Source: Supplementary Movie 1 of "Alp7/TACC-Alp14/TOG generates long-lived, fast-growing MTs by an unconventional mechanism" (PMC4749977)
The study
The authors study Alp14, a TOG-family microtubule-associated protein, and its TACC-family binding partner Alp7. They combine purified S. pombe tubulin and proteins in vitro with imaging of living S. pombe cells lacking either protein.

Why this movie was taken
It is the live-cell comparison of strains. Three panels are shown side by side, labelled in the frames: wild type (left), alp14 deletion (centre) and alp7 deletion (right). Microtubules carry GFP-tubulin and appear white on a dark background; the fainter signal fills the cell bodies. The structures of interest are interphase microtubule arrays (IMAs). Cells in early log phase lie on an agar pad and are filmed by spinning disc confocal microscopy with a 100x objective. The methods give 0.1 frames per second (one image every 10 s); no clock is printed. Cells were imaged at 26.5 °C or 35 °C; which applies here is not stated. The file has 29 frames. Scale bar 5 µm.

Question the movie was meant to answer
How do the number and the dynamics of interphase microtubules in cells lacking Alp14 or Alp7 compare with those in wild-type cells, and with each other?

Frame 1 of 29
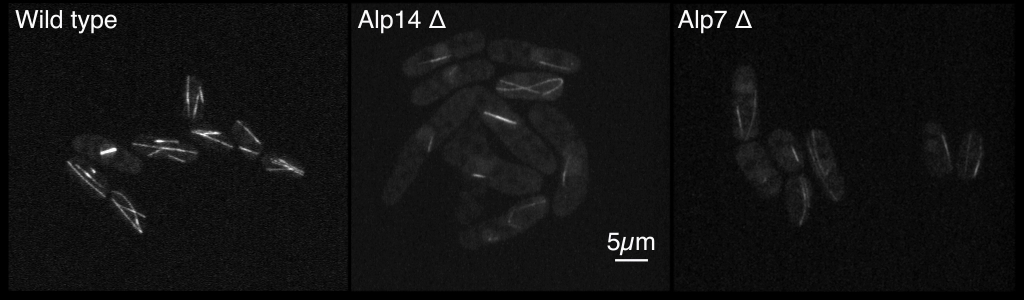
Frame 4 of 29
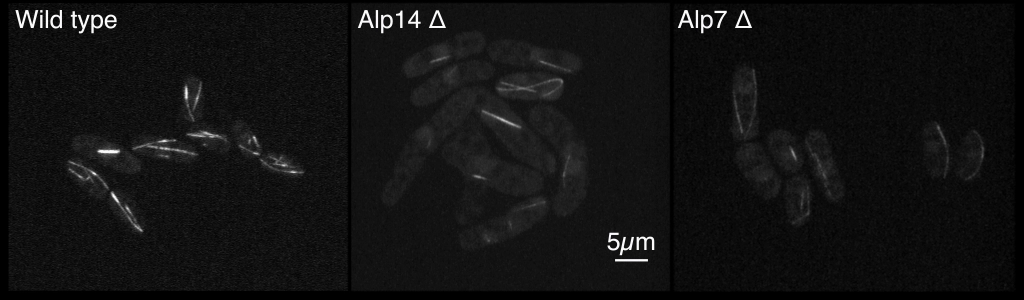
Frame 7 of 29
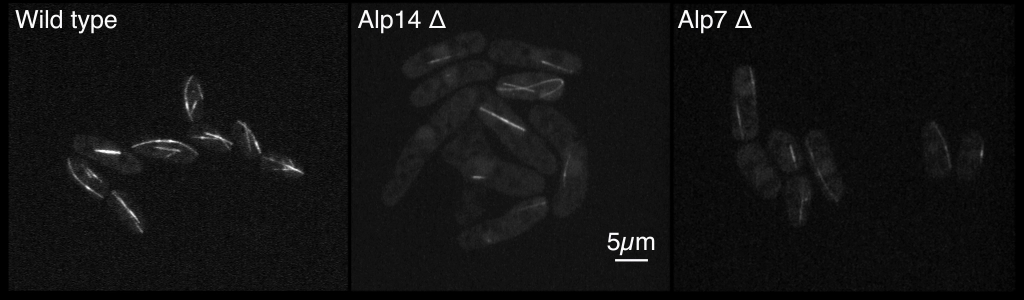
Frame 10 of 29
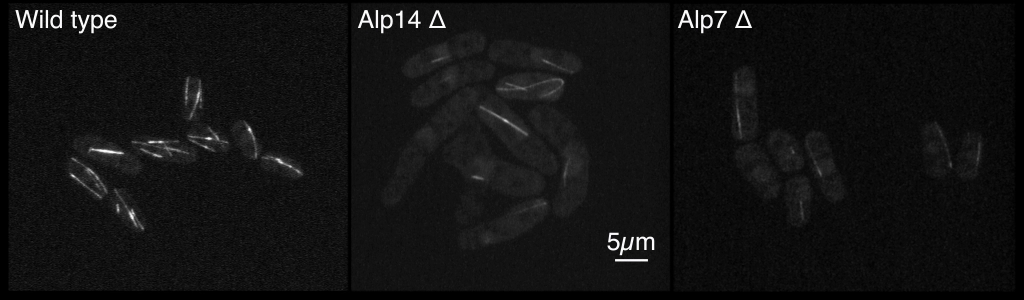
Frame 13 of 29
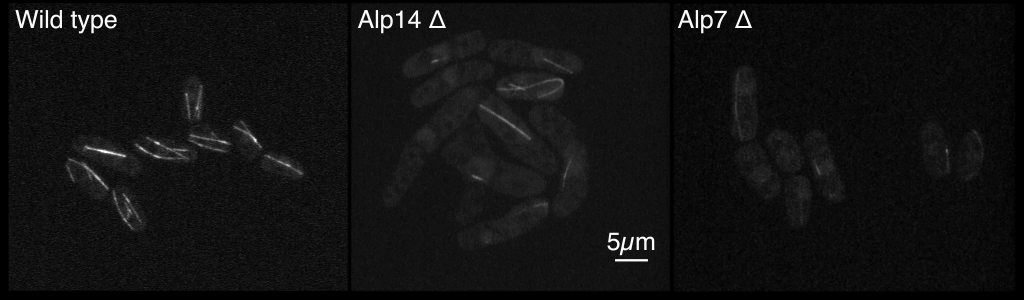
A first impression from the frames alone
Slow retraction from both ends until a bundle vanishes, with no abrupt collapse. Seen: the shorter crossing bundle loses about 6 µm in about 240 s, from both ends, and passes through a small spot before disappearing. That is under 1 µm/min per end if frames are 10 s apart. Wild-type bundles in the same movie lose several µm in one 10 s step and often stop at a bright stretch. Established: shrinkage after catastrophe is usually fast, and antiparallel overlaps usually survive. Inference: without Alp14, ends may be in a slow or paused state, with crosslinkers braking loss, or several microtubules in the bundle may end at staggered times. The complete loss of the presumed overlap is as unusual as the slow rate.

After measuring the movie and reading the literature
One mutant microtubule bundle slowly shrinks away
In one fission yeast cell lacking the microtubule-growth protein Alp14, one of nine microtubule structures followed shortened slowly and unevenly at both visible ends over about four minutes until it was gone; slow shrinkage and frequent pausing are already published for this mutant, and three of the other structures had faster losses.

Fission yeast interphase arrays normally keep a central antiparallel overlap while their plus ends grow and shrink (PMC2996303). The first reader saw one alp14Δ array dwindle from both ends until it was gone.

The observation holds, for 1 of 9 alp14Δ structures followed. The shorter of two crossing structures measured 6.2 µm in frame 1, 3.4 µm in frame 10 and 1.9 µm in frame 15; simulated bundles were recovered to about 0.1 µm. By eye it then became a stub, a spot, and nothing by frame 25. The left end retreated at 0.74 and the right at 1.09 µm/min over frames 1-14, unevenly: the right end ran at 2.4 µm/min for 30 s, then paused. Brightness per length stayed steady while length fell threefold, which argues against bleaching, tilt or defocus. Its neighbour in the same cell persisted.

It is not the rule in this strain. Three of the nine, two of which were lost and one of which regrew, dropped 1.1-1.4 µm in one 10 s step, more than any step of the target. So the slow, gradual course belongs to this array and cannot be assigned to loss of Alp14 in general.

The interpretation is only partly supported. Slow or paused ends fit what is seen. A lost overlap does not have support: the arms are about equally bright and the centre is no brighter than a crossing predicts. Crosslinker braking, staggered ends and end polarity are untested, and sliding with loss at one end could look the same.

The source paper reports the underlying phenotype. Mean shrinkage in alp14Δ is 4.3 against 10.2 µm/min in control, with 65% against 20% of time paused (Fig. 1E,G; Tables S3-S4). Most single-end steps here are under 0.24 µm, which the Methods, for the in vitro assay, call a pause. Image correlation agrees that the five alp14Δ cells compared change less than seven wild-type cells, this one least, though noise differs between panels. Wild-type single-step losses could not be measured.

The paper's other movies are in vitro, so there is no repeat. What is left as new is one vivid example, gradual loss at both visible ends to extinction. I judge it real and mostly ordinary, with about a 10% chance that it shows loss of minus-end protection. Z-stacks at 1-2 s with a plus-end and an overlap marker would decide.

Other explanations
Not exclusive, so the figures do not add to 100%.
1. Several microtubules ending at staggered times, or a parallel bundle (about 30%). For: fitted density is 1.1-1.7 times that of the long neighbour. Against: no clear brightness steps along the arms, and brightness per length did not fall.
2. Crosslinkers braking loss (about 15%). For: other structures in the panel lose polymer faster, so something local may slow this one. Against: no visible overlap; no marker. Untested.
3. Loss at one end while the polymer slides, imitating loss at both (about 20%). No lattice mark, so not excluded; total length loss is unaffected.
4. Fast shrinkage and regrowth averaged by 10 s sampling (about 20%). For: F shrinks and regrows; target reversals of 0.14-0.18 µm, close to the fit error. Against: no large excursion in 14 target steps. Untested at 1-2 s.
5. Tilt, defocus or bleaching (under 5%). Against: constant brightness per length, stable neighbour.
6. Wrong clock making the loss ordinary (under 10%). Spindles lengthen about 2 px per frame (wild type 1.9; alp14Δ by eye), about 1.8 µm/min for alp14Δ at 10 s, already fast for yeast anaphase (established), so a shorter interval is unlikely.
7. Photodamage or an unhealthy cell (about 10%). For: this cell has the lowest turnover of those compared. Untested.

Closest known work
Nearest: PMC4749977 (source, opened): reduced shrinkage rate and more pausing in alp14Δ, same strain and movie. Left as new: one array seen to shorten at both visible ends until gone, with no visible overlap.
PMC2996303 (opened in passages): wild-type arrays have a stable central antiparallel overlap; dis1Δ raises shrinkage velocity by 28%, the opposite direction for the other TOG protein.
PMC9701203 (opened in passages): Alp14 knockouts have short, fragile microtubules; Xenopus XMAP215 raises growth and shrinkage rates; Stu2 mutants have reduced dynamics. Same kind of effect, other systems.
PMC2705800 (opened in passages): Alp7-Alp14 shuttling and array defects; no shrinkage rates in those passages.
PMC6834199 and PMC3578873 (abstract openings only): Alp14/Dis1 roles; plant MAP65 bundling limits depolymerization in vitro.

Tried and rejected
Against my reading: fast losses in 3 of 9 alp14Δ structures; target runs slower than the paper's alp14Δ mean. Failed or dropped: segment fits after frame 15; spot tracking after frame 23, which jumped to the neighbour; threshold spindle lengths for alp14Δ, erratic; first extent measure for structure A, replaced; C lengths, erratic. Wild-type microtubules could not be matched between 10 s frames, so the first reader's 'several µm in one step' in wild type was not measured; the wild-type panel has no bar of its own. In vitro shrinkage was not measured: no cells. Searches found no report of both-end loss in alp14Δ, in openly licensed papers only. Tests that cannot be run here: polarity, overlap marker, z-stacks, fast sampling.

